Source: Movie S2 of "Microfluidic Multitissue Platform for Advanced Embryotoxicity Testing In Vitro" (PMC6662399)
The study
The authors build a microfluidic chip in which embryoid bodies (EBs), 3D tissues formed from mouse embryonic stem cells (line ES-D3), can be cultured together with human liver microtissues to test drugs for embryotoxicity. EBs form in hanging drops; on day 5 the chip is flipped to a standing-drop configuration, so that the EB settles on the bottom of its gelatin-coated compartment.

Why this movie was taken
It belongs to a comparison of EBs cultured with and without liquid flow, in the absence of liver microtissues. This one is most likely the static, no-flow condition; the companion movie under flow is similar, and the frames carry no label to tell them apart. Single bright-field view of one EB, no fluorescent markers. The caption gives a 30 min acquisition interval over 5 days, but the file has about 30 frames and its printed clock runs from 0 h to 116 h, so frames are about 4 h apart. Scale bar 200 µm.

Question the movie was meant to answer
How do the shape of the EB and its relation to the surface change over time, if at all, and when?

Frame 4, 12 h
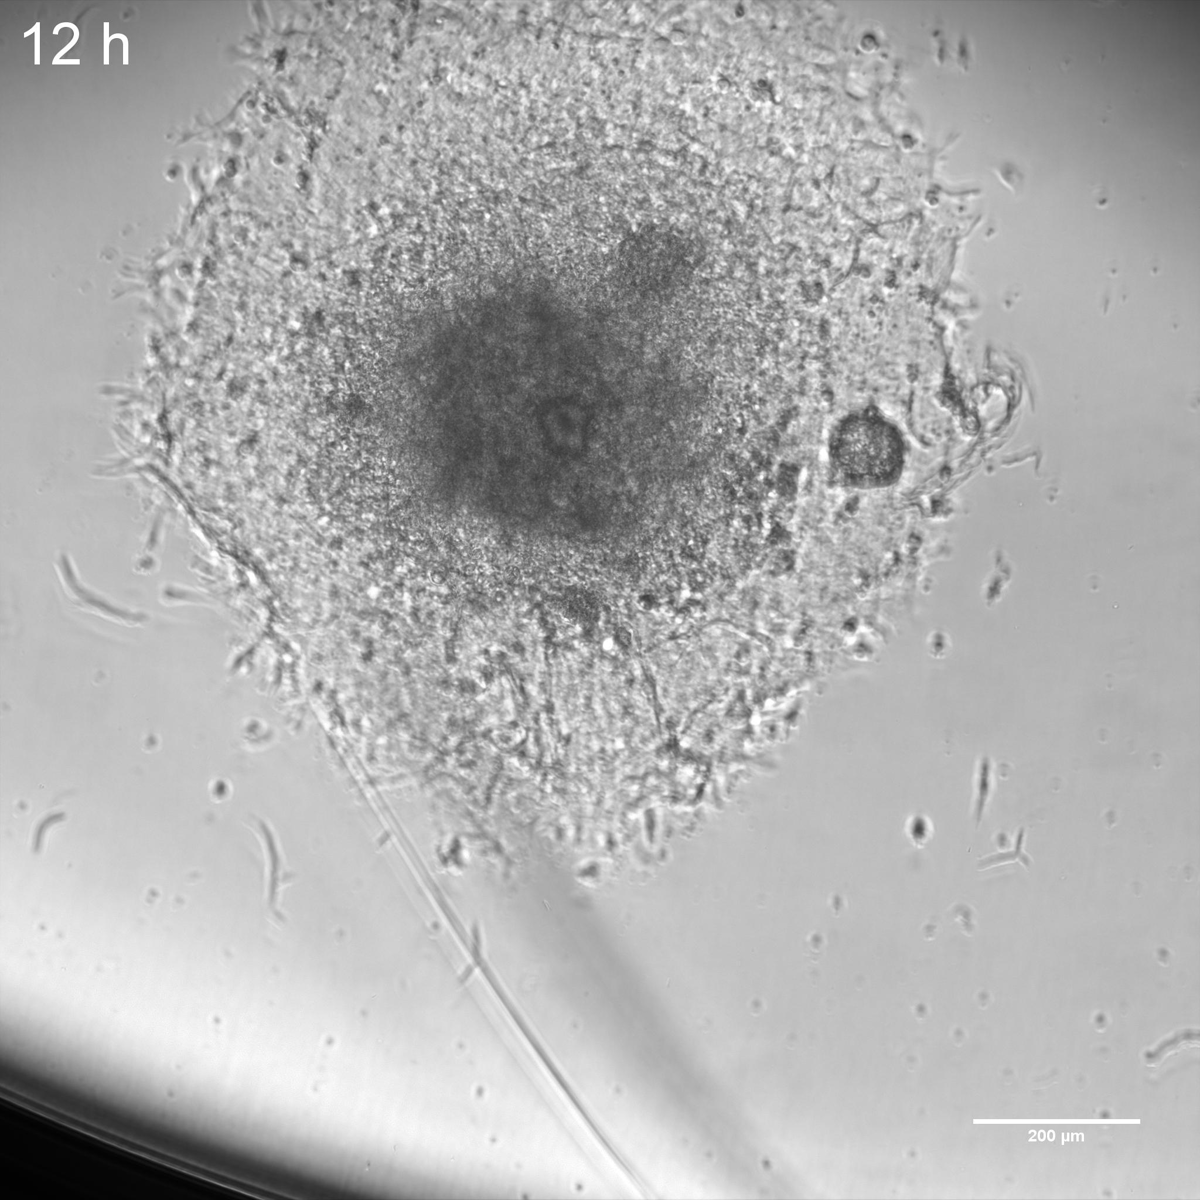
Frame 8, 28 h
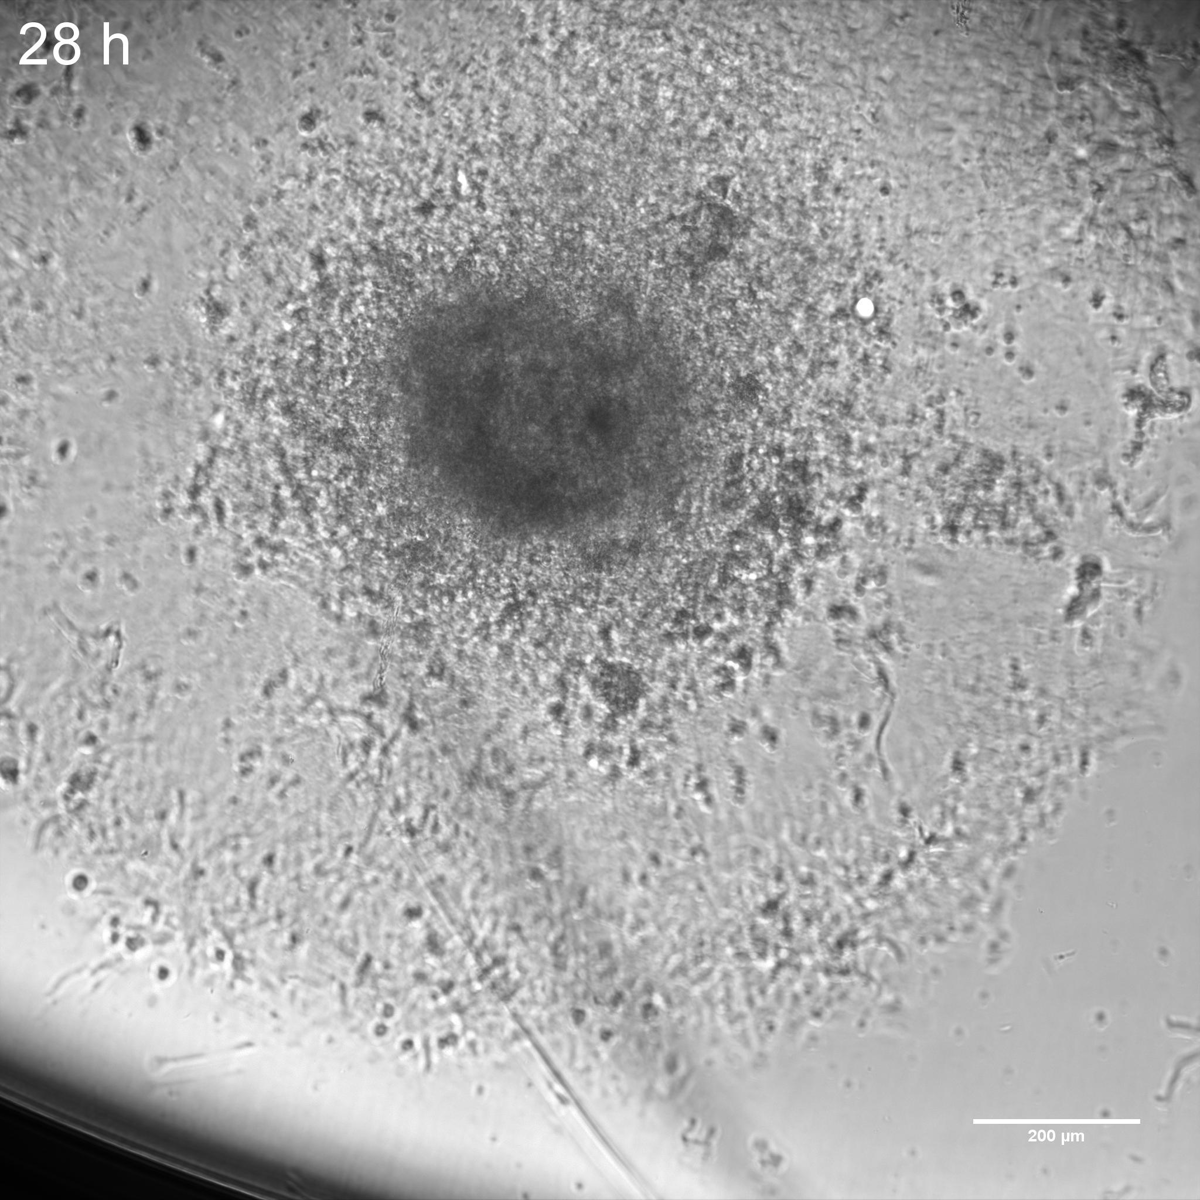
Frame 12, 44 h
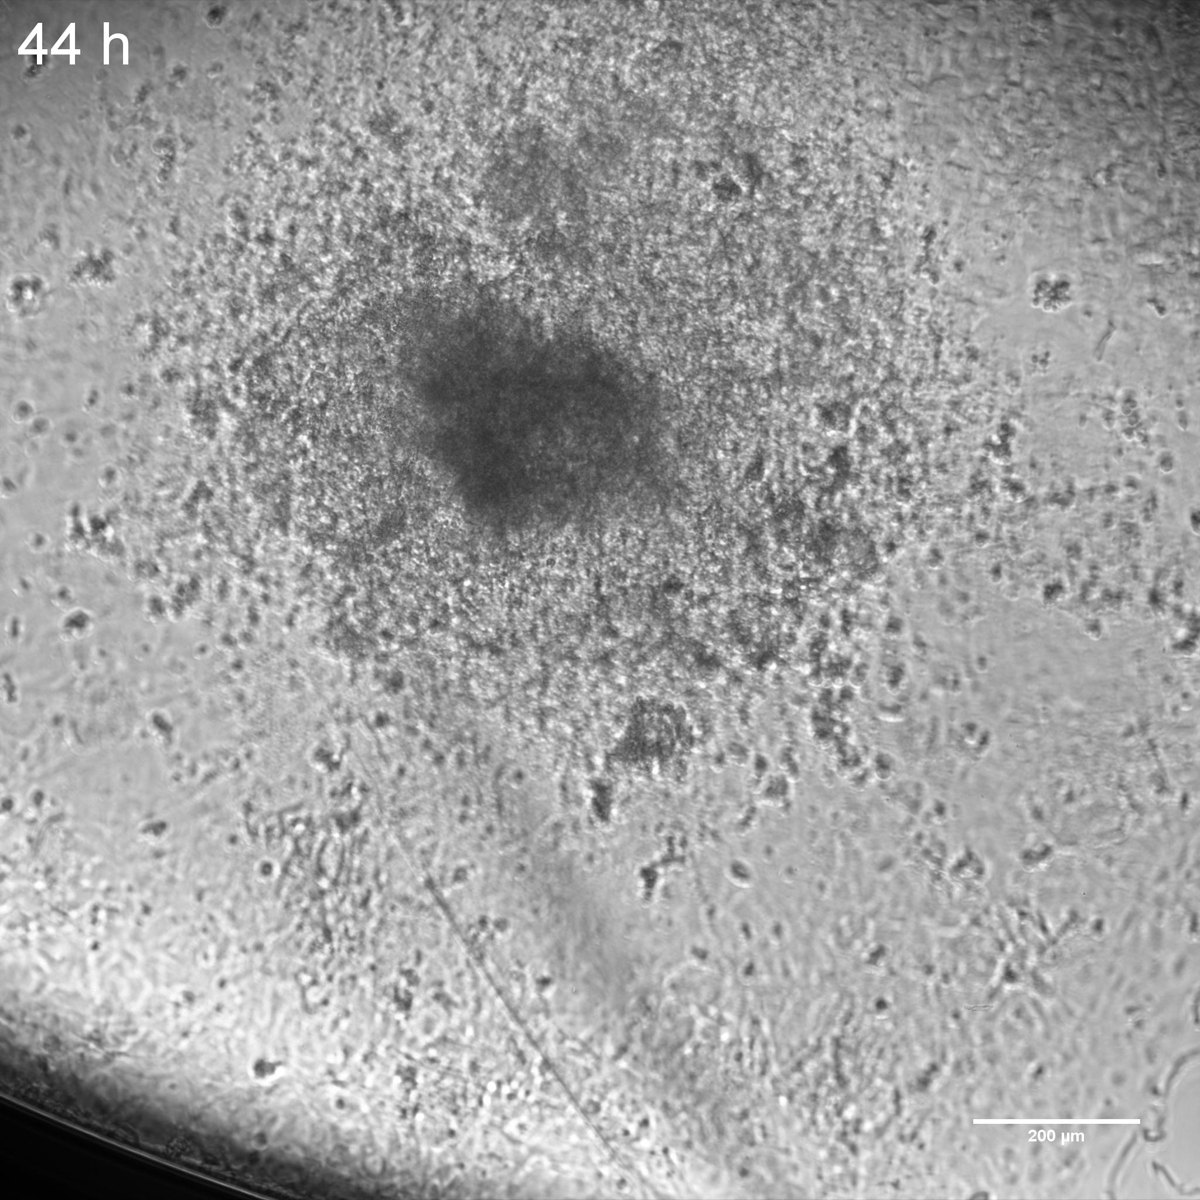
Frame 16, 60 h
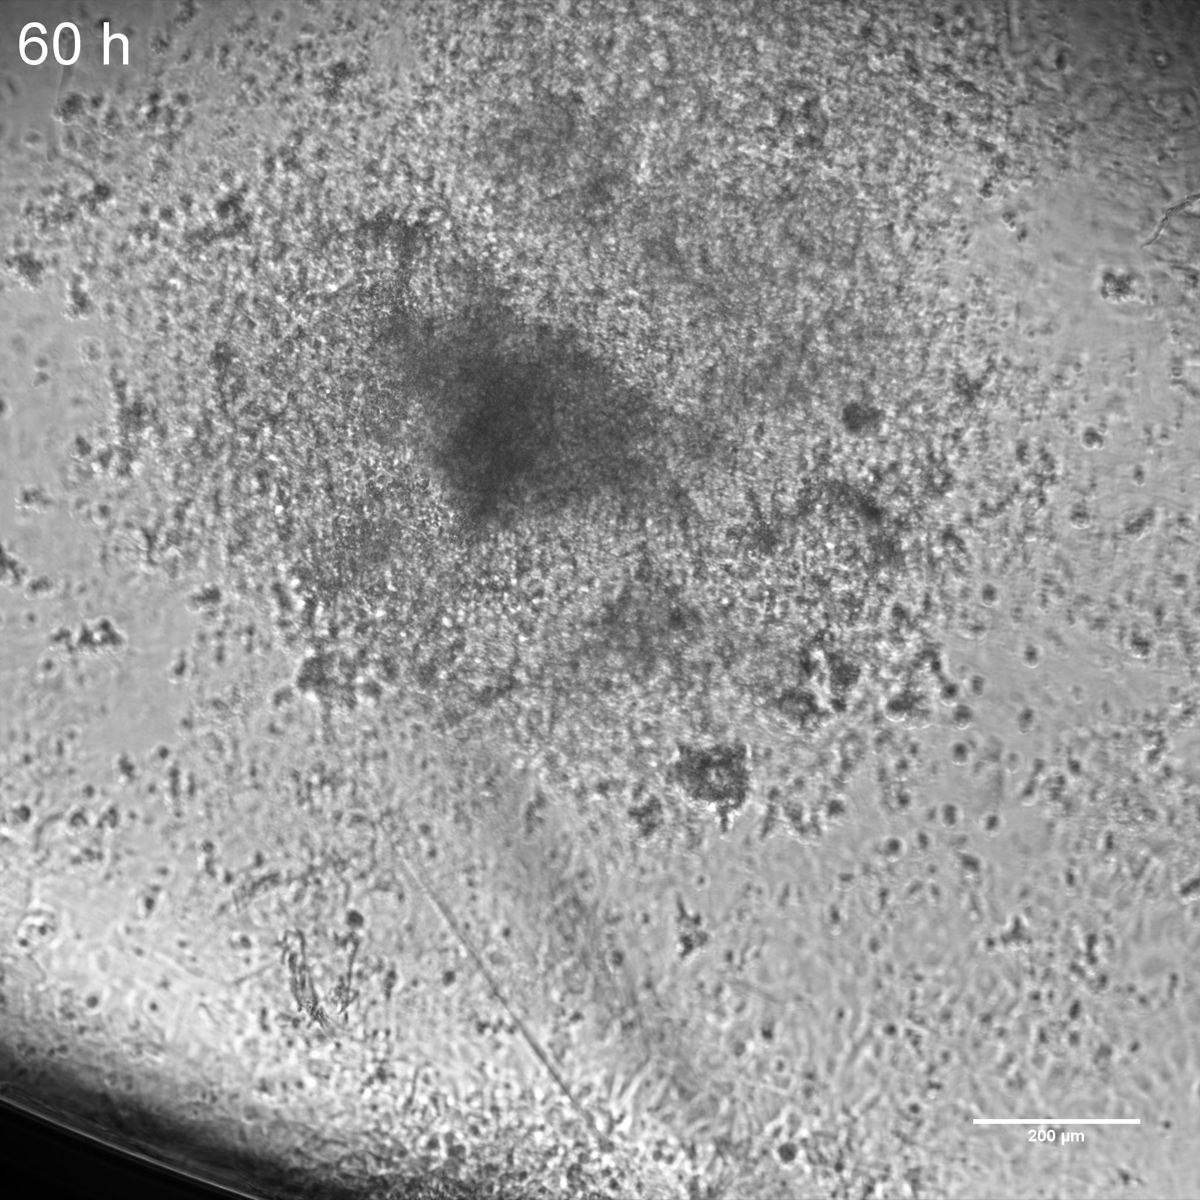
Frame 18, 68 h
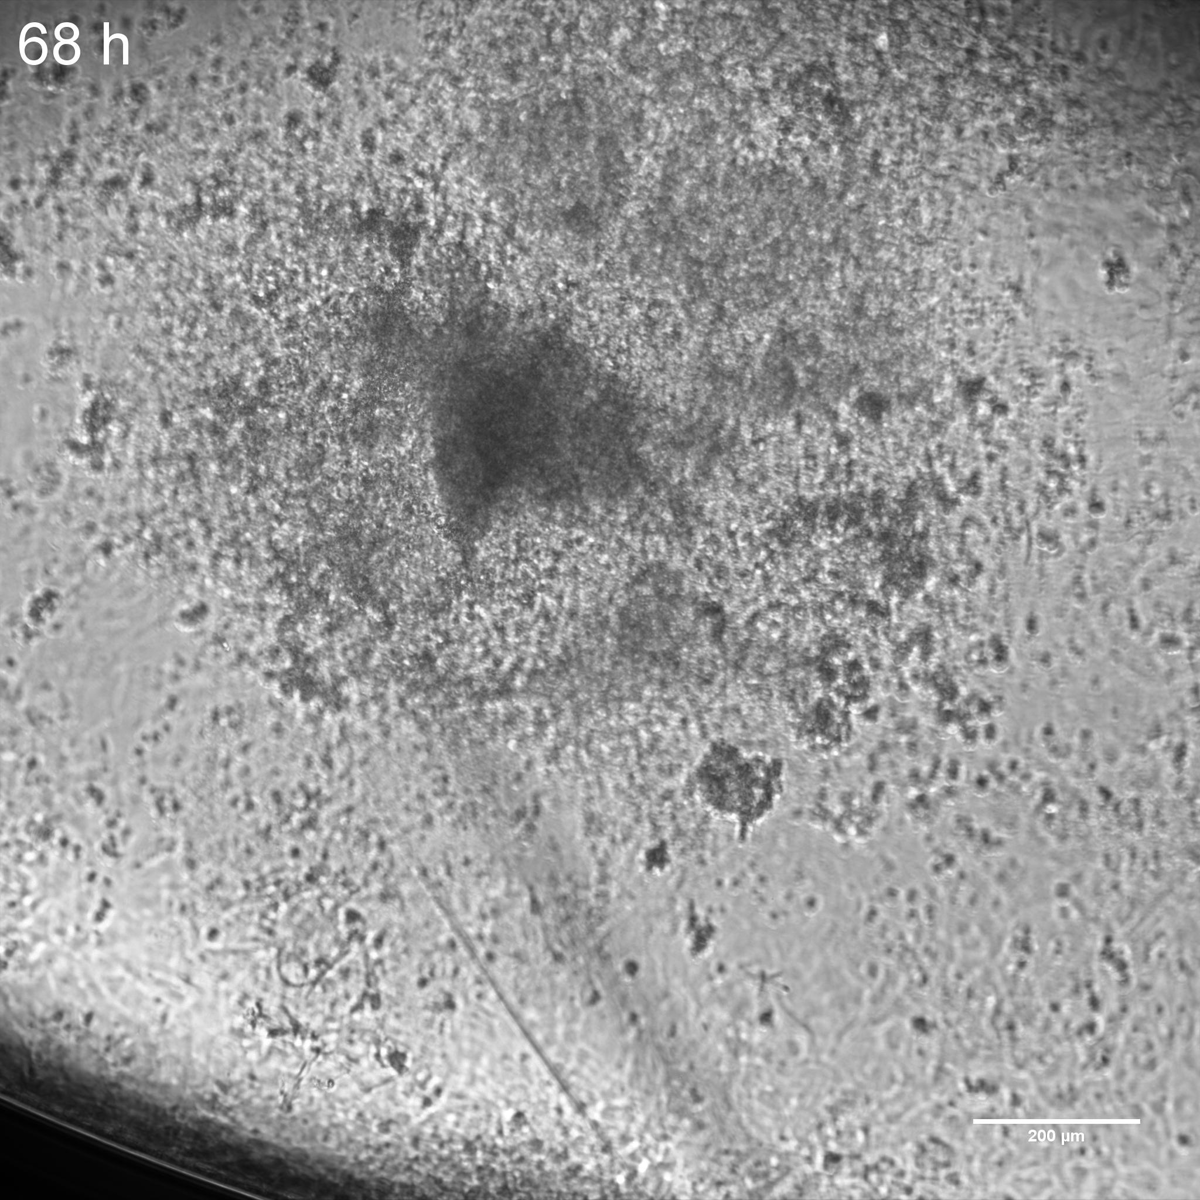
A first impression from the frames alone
The rim cluster can be traced back toward a dense patch at the core margin by 8-12 h, then stays compact for days before enlarging. Seen: a dark patch at the core's wall-facing margin at about 8-12 h becomes a discrete clump at the ring's rim by 16-24 h. It travels outward for the rest of the movie without spreading, and enlarges late with a darker focus at one end. Inference: it may be a pre-existing cohesive subdomain of the embryoid body rather than a chance heap of shed cells. Strong cell-cell adhesion, as in residual pluripotent or early organised epithelial tissue, would resist spreading. Proliferation, captured cells or flattening could explain the late growth.

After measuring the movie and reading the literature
A compact clump rides outward and grows
In one flattening ball of mouse stem cells, one small clump near the edge, followed from about 16 hours, stayed compact while being carried outward for four days and grew larger, but where in the ball it came from, why it grew and what it is made of are untested.

Two tests that the first reader's idea needs are missing or failed. No marker or clonal label exists, and tracing the clump to 8 h failed along with a positive control. What it is, and whether it was a distinct part of the embryoid body, is therefore unknown.

What is seen concerns one clump in one embryoid body. A granular patch lies outside the core at 12-16 h, becomes a discrete clump by 24-28 h and is still compact at 116 h near the wall. Matching supports one identity at 16-28 h (NCC 0.83-0.86) and only fairly at 12 h (0.76, below the random 95th percentile of 0.78). It fails between 32 and 36 h, where continuity rests on the eye.

The clump moves 212 um at 16-68 h and 278 um at 72-116 h. Until 68 h the surrounding tissue moves downward in 13 of 13 steps, by less than the clump in 11 of 13; this measurement is weak. Being carried by the outgrowth is thus a fair inference, not a proof. One side bud of the same body disperses, its contrast falling from 51.9 to 4.5 between 20 and 36 h while the clump's rises. This is one piece against one; the clump may also rest on cells and not on gelatin.

'Compact for days before enlarging' needs correction. Area is flat to 32 h, steps up 62% by 36 h, rises weakly to 68 h, then grows 47% from 72 to 116 h. The strictest contour shrinks in that last interval because a dark focus forms; six of six fixed thresholds rise. Between 68 and 72 h the movie was refocused and the stage moved about 70 px, so sizes across that cut are not comparable. The early step coincides with an attached tail, and a satellite later comes into contact: joining is likely, division may add.

In Movie S3, one body under flow, a dark marginal piece becomes a free clump but loosens after about 101 h. Persistence to the end is therefore one of two bodies. Another nodule in the main movie condenses from two patches at 104-112 h, so late assembly also happens.

The source prints these frames as Fig. S3 without comment. Fusion of cohesive embryonic stem cell aggregates and clusters in plated outgrowths are known. What is left is one time course. The original 30 min frames from 4 to 40 h, with mosaic labelling and staining, would decide.

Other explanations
(1) Assembly from loose or shed cells at the rim, about 30%. For: growth step with an attached tail; 1 other nodule assembles late in this movie, two patches at 104 h becoming one (depth 46.6 at 96 h>89.8 at 112 h>78.1 at 116 h; area 3,324>2,084>2,498 um2). Against: a patch exists by 12-16 h, area flat to 32 h.
(2) Pre-existing pluripotent or early epithelial subdomain (first reader), about 10%. For: compact outline. Against: untested by any marker; cardiac, neural or endodermal nodules could look alike.
(3) Mostly dead or dying aggregate, about 10%. For: dark focus, granular surface, loosening of the S3 clump. Against: growth and smooth outline at 80-96 h. No viability stain.
(4) Position: the clump may sit on other cells and never touch gelatin, while the bud did. Not excluded; depth is not recorded. This can hold together with the best reading or (1).
(5) Focus or stage artefact: excluded for existence and for growth after 72 h; it does account for jumps at 68>72 h.

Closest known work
Nearest opened: PMC7788919 (passages): mouse ES aggregates in suspension enlarge by adding cells and by fusion, and adhesive cells cluster. Same: cohesive ES clusters enlarging by fusion. Differs: suspension, labelled mixtures, no outgrowth.
PMC3349736 (passages): neurons in plated mouse EB cultures aggregate into mounds. Same: compact clusters in an outgrowth. Differs: neural induction; no tracking in the passages read.
PMC8132063 (passages): spreading stem-cell spheroids, OB-cadherin high centrally. Differs: smooth gradient, no travelling fragment.
PMC6662399 (source, opened): prints the frames, no comment.
Search openings only: PMC5691206, PMC12442610 (aggregate spreading as wetting).
Left as new: only the time course of one compact piece in one plated EB. Nine title/abstract searches found no such track.

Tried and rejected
Darkness-peak tracker across 68>72 h: jumped to another patch because of the stage shift; reseeded by hand. Template trace to 8 h: failed, as did its control. Template trace 36>32 h: failed. Neighbour motion after 72 h: at most one window passed. Half-maximum area at the 0.6 level after 92 h: governed by the dark focus. Fixed-threshold areas: inflated by darkening. S3 trace after 100 h: unreliable as the clump falls apart. Origin from the side bud: rejected, it moves right and disperses.

